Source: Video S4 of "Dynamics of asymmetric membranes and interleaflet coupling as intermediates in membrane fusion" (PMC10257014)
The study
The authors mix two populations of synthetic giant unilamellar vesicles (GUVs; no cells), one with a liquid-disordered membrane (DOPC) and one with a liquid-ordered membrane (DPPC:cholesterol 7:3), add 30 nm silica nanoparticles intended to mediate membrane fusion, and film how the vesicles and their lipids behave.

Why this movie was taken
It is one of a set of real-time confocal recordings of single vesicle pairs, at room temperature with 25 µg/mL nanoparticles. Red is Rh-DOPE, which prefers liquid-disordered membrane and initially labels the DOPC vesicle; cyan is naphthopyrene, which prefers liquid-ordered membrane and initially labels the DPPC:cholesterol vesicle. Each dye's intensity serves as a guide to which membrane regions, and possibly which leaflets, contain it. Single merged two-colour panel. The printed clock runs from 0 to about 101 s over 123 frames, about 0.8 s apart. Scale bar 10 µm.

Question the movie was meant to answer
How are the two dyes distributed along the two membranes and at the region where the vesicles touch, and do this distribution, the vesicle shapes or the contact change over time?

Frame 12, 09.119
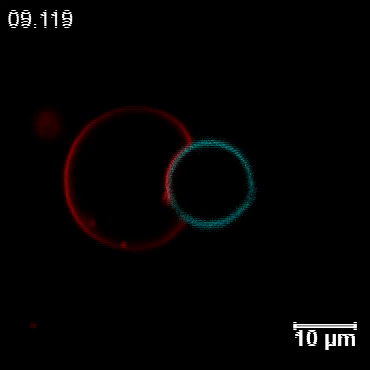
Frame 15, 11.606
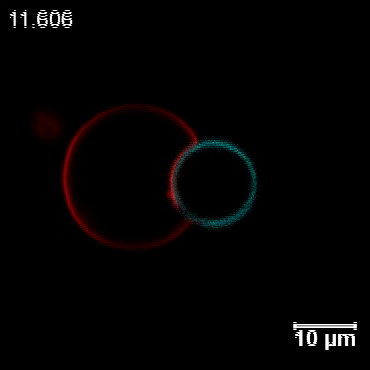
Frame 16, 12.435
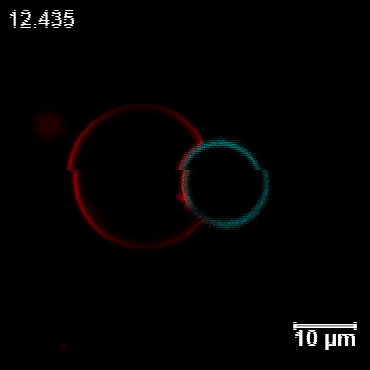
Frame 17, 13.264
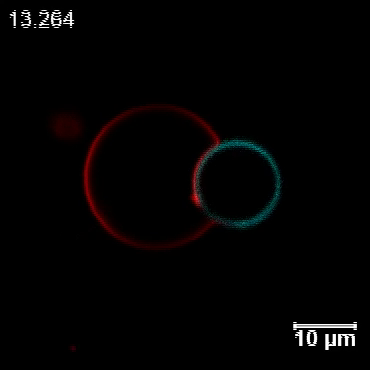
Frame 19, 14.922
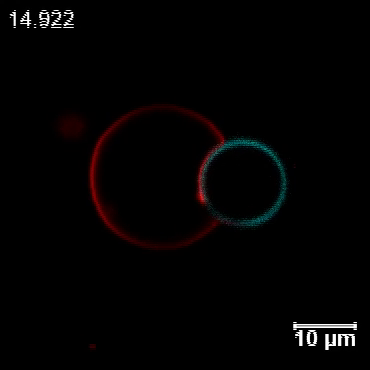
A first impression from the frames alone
The single partition is depleted of both dyes. The frames show a continuous wall with no clear Rh-DOPE. From mid-movie its naphthopyrene is about a fifth of that in the ordered membrane directly across, at the same orientation. A simple hemifusion diaphragm should keep Rh-DOPE in its DOPC leaflet and about half of the naphthopyrene. An intact ordered bilayer should keep all of its naphthopyrene. Neither standard picture fits. Inferred options are a hybrid bilayer whose order is too low for naphthopyrene but whose packing excludes the bulky Rh-DOPE, a partition that lost cholesterol to the DOPC membrane and packed more like a gel, or dye that is present but dark.

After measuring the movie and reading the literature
Wall between two joined vesicles excludes both dyes
In one filmed pair of artificial vesicles that partly joined, the single wall left between them held almost none of the fluid-membrane dye and only about a fifth to 0.3 of the ordered-membrane dye, which does not fit a simple wall made from one layer of each vesicle; what the wall is made of was not tested.

What could not be tested comes first: this is one event, seen in a compressed display movie, and nothing in it measures packing, cholesterol or leaflet make-up.

A fluid DOPC vesicle and an ordered DPPC:cholesterol vesicle lie pressed together, each with its own dye. At frame 12 the red DOPC layer opens at one end of the contact and draws back over the next 90 s, leaving one wall between the two interiors. The first reader said this wall lacks both dyes, and that holds. Against the opposite point on the same ring, where orientation to the laser matches, the ordered-membrane dye is 0.96 before opening and 0.14-0.21 in 40 of 40 late frames. The fluid-membrane dye is 1-3% of a DOPC bilayer in the same 40 frames. Possible clipping widens the ordered-dye value to 0.2-0.3, not to one half. The loss is not complete at frame 12: a blurred stage near 0.4 lasts about 3 s.

A plain hemifusion diaphragm, one inner leaflet from each vesicle, should hold half of each dye, so it does not fit. Membrane area gives a second, weaker test. By two separate fits, late DOPC area changes by -4% to -6% if the wall has no DOPC, and its inner leaflet must grow by 13-15% if DOPC lines the wall. The unlined wall is nearer, but the balance is not exact: it is within 5% in only 3 of 17 late frames, and some DOPC could be present. At 42 s the test cannot decide. I favour, at about 45%, the ordered vesicle's own wall, uncovered and then altered. Loss of cholesterol and gel-like packing is only a suggestion. The missing dye was not found in the DOPC vesicle and left the new gap fast, both awkward for this view. A disordered hybrid wall that rejects Rh-DOPE remains open, since the residual ordered dye is near the authors' disordered/ordered ratio.

It repeats in 0 of 3 other movies. One shows the reverse, a wall that keeps Rh-DOPE and loses naphthopyrene, as do Figures 4 and S5.

The nearest known work is the source paper. It reports the Rh-DOPE exclusion, once, as ordered dominance, and Figure 5 plots naphthopyrene at 48 and 43% without comment. Only 3.5-6% of one-pixel lines in the movie reach 42%, so those lines may be high draws, or raw data may differ. What is left as new is the deeper, orientation-matched loss and its conflict with the two-leaflet picture. The most relevant older diaphragm paper could not be opened. Raw channels and a Laurdan map of such a wall would decide.

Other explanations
1. Standard hemifusion diaphragm, one inner leaflet from each vesicle with both dyes in normal amounts (about 7%). For: authors' structure; brief near-half Npy at opening; area demand small (+2% to +3%) at 42 s. Against: Rh-DOPE ~2%, Npy 0.2-0.3, late area demand +13% to +15%.
2. Hybrid or disordered diaphragm whose packing rejects Rh-DOPE (about 25%). For: Npy ~0.2 is near the authors' Ld/Lo ratio of 1/7.5 (range 1/4.4 to 1/9.8); partial DOPC content would balance the second area fit; the paper reports Npy expulsion by coupling. Against: coupled domains and the flat wall in mmc4 and Figure S5 keep Rh-DOPE.
3. Lo wall with Npy still present but dark, tilted or bleached (about 13%). For: the missing dye is not traced. Against: adjoining Lo membrane in the same scans keeps ~0.95; no Rh-DOPE there to quench it. Dye tilt not tested.
4. Display clipping turns a true half into a fifth (about 10%). For: Figure 5 gives 0.48 and 0.43 by peak; zero background; patch c reads 0.47 in the movie against 0.56 in print. Against: profile shapes allow 0.21-0.30; only 3.5-6% of one-pixel lines in the movie reach 0.42. It cannot explain the missing Rh-DOPE.

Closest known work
PMC10257014 (source; opened, text read through): nearest known result. Same event; Rh-DOPE exclusion stated and lowered Npy plotted. Left as new: matched-orientation Npy value of ~0.2-0.3 instead of ~0.45, the explicit double depletion, its conflict with one leaflet from each vesicle, and a (not decisive) area test.
PMC5374201 (opened at passages): SNARE hemifusion of giant vesicles, diaphragm argued not to spread; no doubly dark wall in the passages read.
PMC12848276 (opened at passages): dark ordered or gel domains in giant vesicles; no fusion.
PMC2849057 (large protein-free hemifusion diaphragms): tried, not in the open collection; may hold closer prior work. Enoki and Feigenson: seen only as described by the source.

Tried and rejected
Polarisation as the cause: opposite points agree before the event (0.96). Rh-DOPE traces: mostly display bleed. Clipping as the whole cause: profile fit gives 0.21-0.30. Gain or focus step at frames 98-104: ratio unchanged. Npy moving visibly into DOPC: not seen. First area fit failed in frames 73-82; refitted by another method, which weakened the unlined-wall claim from -4% to -5.6% and the lined-wall excess from +15% to +12.8%. Variance-mean test of offset: inconclusive. Lo radius dip of 4-5% at frames 12-16: may be focus, not pursued. Papers on Npy in gel: none open found.

